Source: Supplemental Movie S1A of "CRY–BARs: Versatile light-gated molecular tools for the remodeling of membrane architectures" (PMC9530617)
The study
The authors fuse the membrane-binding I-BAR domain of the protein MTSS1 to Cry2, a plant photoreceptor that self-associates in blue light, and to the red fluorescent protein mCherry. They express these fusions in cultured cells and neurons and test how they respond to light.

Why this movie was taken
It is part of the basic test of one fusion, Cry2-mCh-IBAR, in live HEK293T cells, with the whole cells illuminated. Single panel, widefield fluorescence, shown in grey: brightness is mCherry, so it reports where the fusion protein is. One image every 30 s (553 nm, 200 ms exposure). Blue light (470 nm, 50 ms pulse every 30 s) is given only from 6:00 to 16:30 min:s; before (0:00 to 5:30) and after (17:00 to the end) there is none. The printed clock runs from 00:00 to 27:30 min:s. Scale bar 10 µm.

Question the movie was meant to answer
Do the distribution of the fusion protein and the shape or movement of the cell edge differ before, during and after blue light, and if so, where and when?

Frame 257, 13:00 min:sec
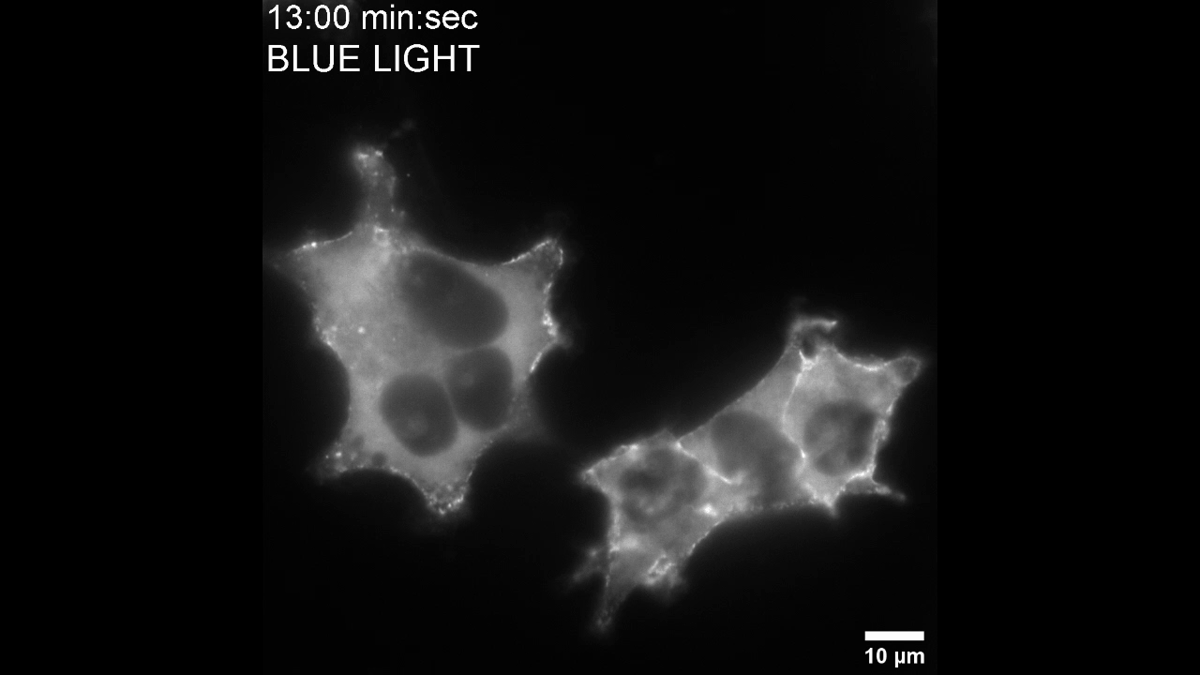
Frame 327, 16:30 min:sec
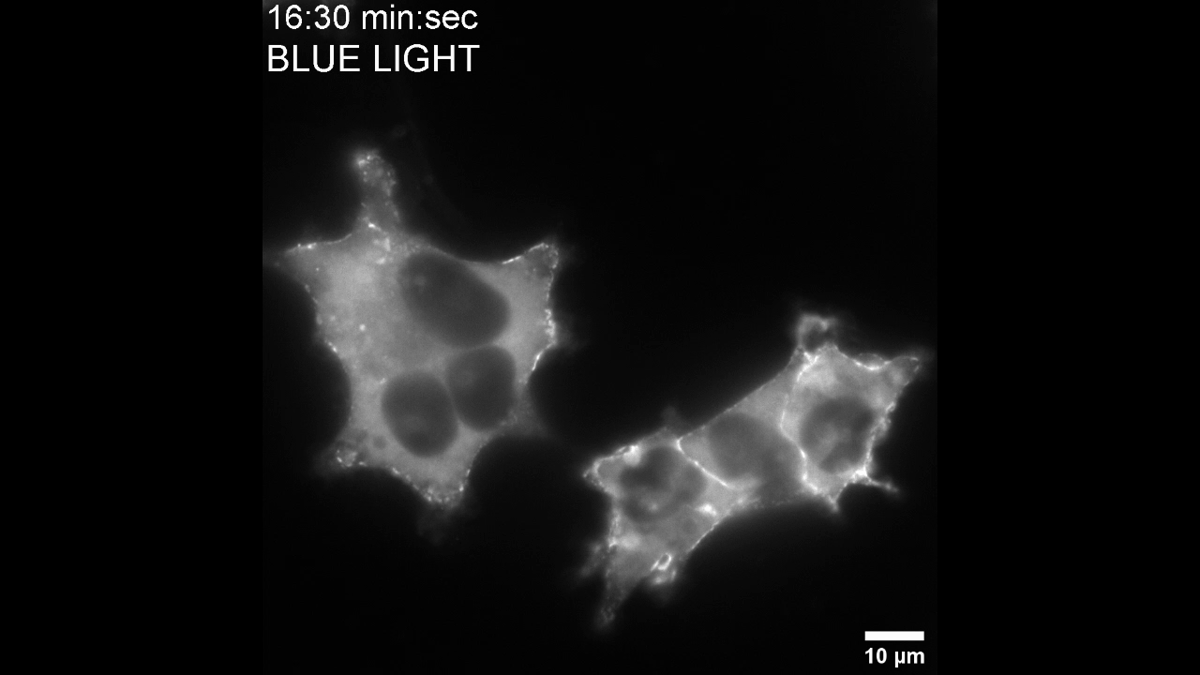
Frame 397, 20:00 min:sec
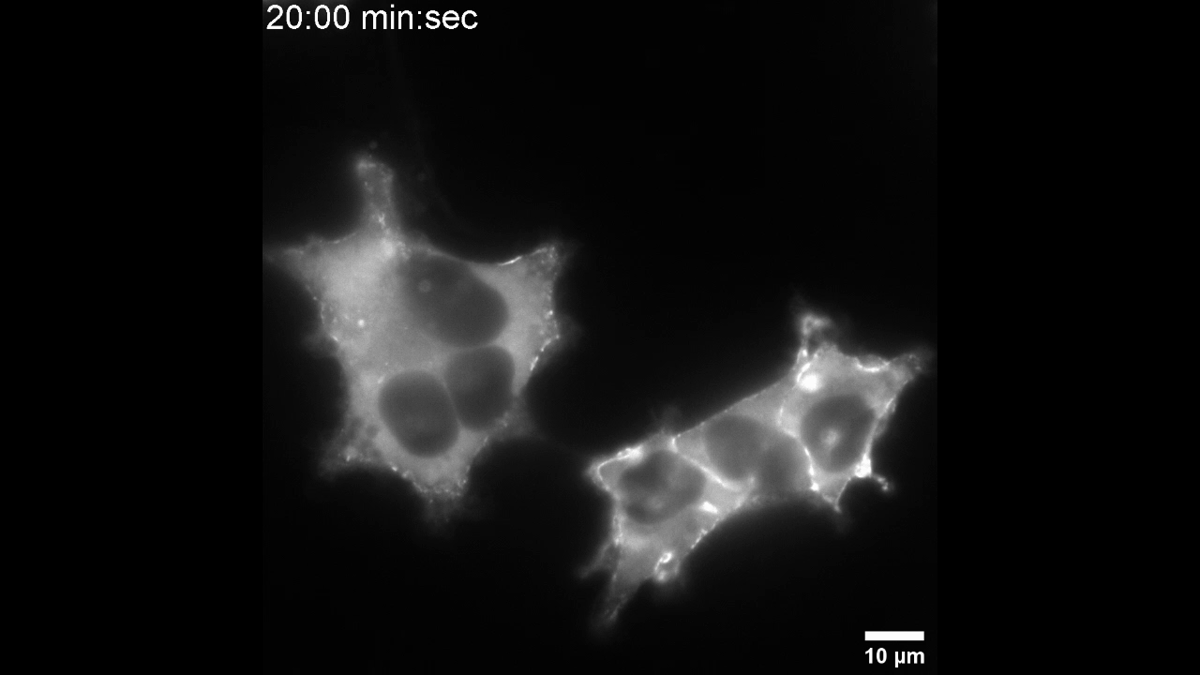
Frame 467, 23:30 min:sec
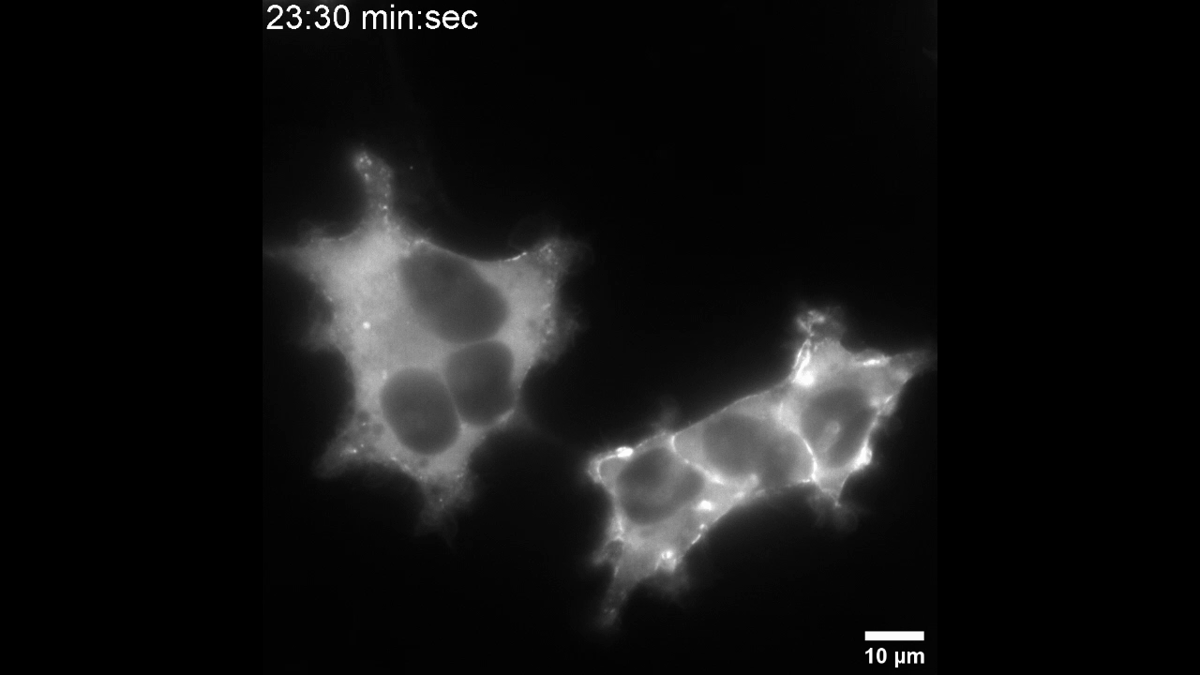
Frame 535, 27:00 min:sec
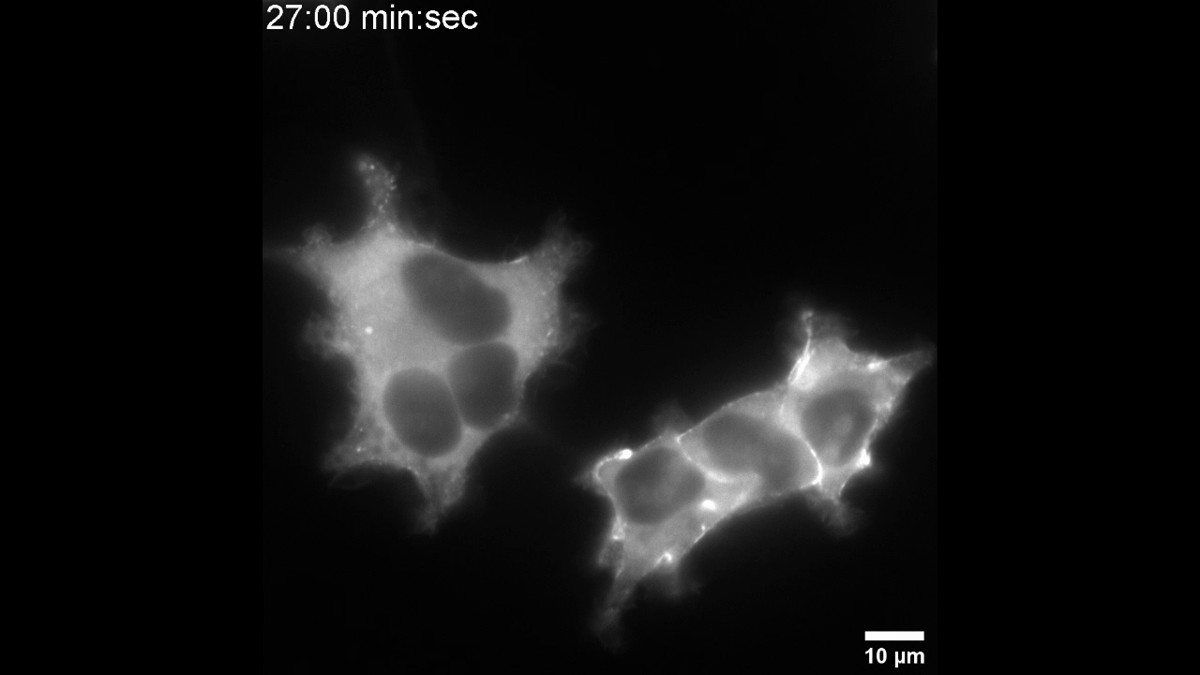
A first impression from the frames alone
The middle cell rounds up and its taut upper edge flips from concave to convex, mainly after the light ends. Frames: the upper free edge of the middle cell is straight to concave through the dark and early light, about straight by 14:00-16:30, and clearly convex by 22:00-27:30, with a notch where it meets the top tuft. Over the same time the contacts curve around the middle nucleus and the group's cytosol looks brighter. The notes say taut edges hold, so this slow change was missed. Knowledge: a concave edge between adhesions reflects line and surface tension with little outward pressure; a convex one suggests lost anchorage, higher pressure or cortical rounding. Inference: the cell may be detaching and contracting as a late effect of losing protrusions, outlasting the beads. Phototoxicity or mitotic entry are alternatives, though no nuclear breakdown is seen.

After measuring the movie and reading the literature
One cell's corner pulls back, not rounding
In one cell of one movie the upper corner slides away from the tuft, mostly while the light is on, leaving a slightly bulged top edge and a more hollow bottom edge; cells that barely respond to light change their edges at least as much, so the light is not shown to cause it.

What cannot be shown comes first: no matched dark or Cry2-mCherry movie is available and no adhesion, myosin or height marker was imaged, so neither a light cause nor loss of anchorage can be tested here. The nearest control came out against a special light effect. Cells carrying the WH2 fusion, which the authors find stays cytosolic in light, change the sign of edge curvature in 3 of 3 arcs measured, one of them from concave to convex.

What is seen, in 1 cell of 1 movie, is this. The middle cell of the right-hand group begins as a wedge whose upper edge runs from its left junction to the tuft. In the dark that edge is about straight at most thresholds; it is clearly concave early in the light. From about 11 min the upper corner leaves the tuft and slides down the right neighbour, leaving a notch and a short, slightly convex edge over the nucleus.

The timing differs from the first reading. About 85% of the 22 px (3.9 µm) withdrawal is over before the light stops. What falls afterwards is the fitted curvature passing through zero: -4.3 px at 9-12 min, -2.1 at 15-16.5, +0.6 at 18-20, +4.1 at 24-27.5. The bulge is under 1 µm, and vanishes at the lowest threshold.

Rounding is contradicted. The lower edge of the same cell grows more concave, from about -6 to -15 px, its cytosol does not brighten, and the nucleus stays visible. Focus changes with the light and can tune the curvature, but not relocate one end of an edge while the other stays.

My reading is corner withdrawal, with the anchor's release inferred. Concave arcs strung between adhesions are known. The authors' plots of area loss and thickening in light keep a light contribution possible; I put it at 0.4, below ordinary rearrangement at 0.55. Other results against it: the lag of about 5 min, 0 of 5 left-group arcs becoming convex, and the arc in the local-light movie staying concave.

The paper reports the class of event (retraction, reshaping, 'membrane rounding') but not this cell or its curvature; Figures 2-9 and Supplements S1, S2 and S4 were opened. What remains new is slight. Matched dark cells, an adhesion marker and stacks would decide between the two causes.

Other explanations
(a) Cell rounding or detachment from pressure, late after light (the reader's reading). For: late convexity, curved contacts. Against: lower edge more concave, middle cytosol not brighter, most movement in light. Adhesion and height untested. Probability 0.07.
(b) Light-driven retraction as in the paper. For: timing, tuft collapse, Fig. 4B area loss. Against: 1 edge, lag, WH2 arcs change as much, IBAR-Cry2-mCh in Fig. 4B shows no area loss. Probability 0.4 as contributor.
(c) Thickening/contraction as in Fig. 8. For: group area -10%. Against: height unmeasured, the middle cell does not brighten. Probability 0.25 as contributor.
(d) Focus or threshold artefact. For: sharpness follows light; dark value depends on threshold; final convexity absent at 0.25. Against: notch plain by eye. Probability 0.05 for the whole effect, but it may supply much of the sub-micron final bulge.
(e) Mitotic rounding. Against: nucleus stays dark and bounded to the end. Probability 0.02.
(f) Phototoxicity. Not testable here; no blebbing or death seen. Probability 0.05.
Causes (b), (c) may overlap, so these do not sum to one.

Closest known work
PMC9530617 (source, opened): same cells and tool; reports light-driven retraction, 'membrane rounding', area loss, thickening. What is left as new: only that one cell's corner withdraws along a neighbour and its edge changes sign, which also occurs in WH2 cells, so little.
PMC8391736 (opened, passages): nearest for mechanics; concave arcs between adhesions set by line against surface tension (R = lambda/sigma). Differs: patterned U2OS, no optogenetics, no loss of anchor followed in the passages read.
PMC5309899 (opened, search passages only; abstract): light-controlled RhoA raises traction and intercellular tension. Differs: direct RhoA; no edge flip in what I read.
PMC12113259 (abstract only): optogenetic RhoA GEF, retraction or protrusion.
PMC10173786 (abstract only): MTSS1 supports epithelial junction integrity; no optogenetics.

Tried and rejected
Gradient-maximum edge picking was noisy. Whole-field drift correlation was biased by retracting processes; a nuclear crop gave 0-6 px. Left-group arcs are threshold-sensitive in the dark because of the protrusion fringe. The mmc4 arc looked straighter late but stayed concave, so it is not a repeat. Whole-mask displacement is unreliable outside the corner box: values of 40-80 px come from mask pieces merging or holes opening, so only the corner box and the WH2 arcs are used; the mmc5 bar was not found, so WH2 values are in px only. My earlier statement that the flip is in 0 of 5 movies rested on viewing and is withdrawn, because the WH2 arcs flip. Middle-cell area and contact curvature were not segmented (contacts faint before 9 min).

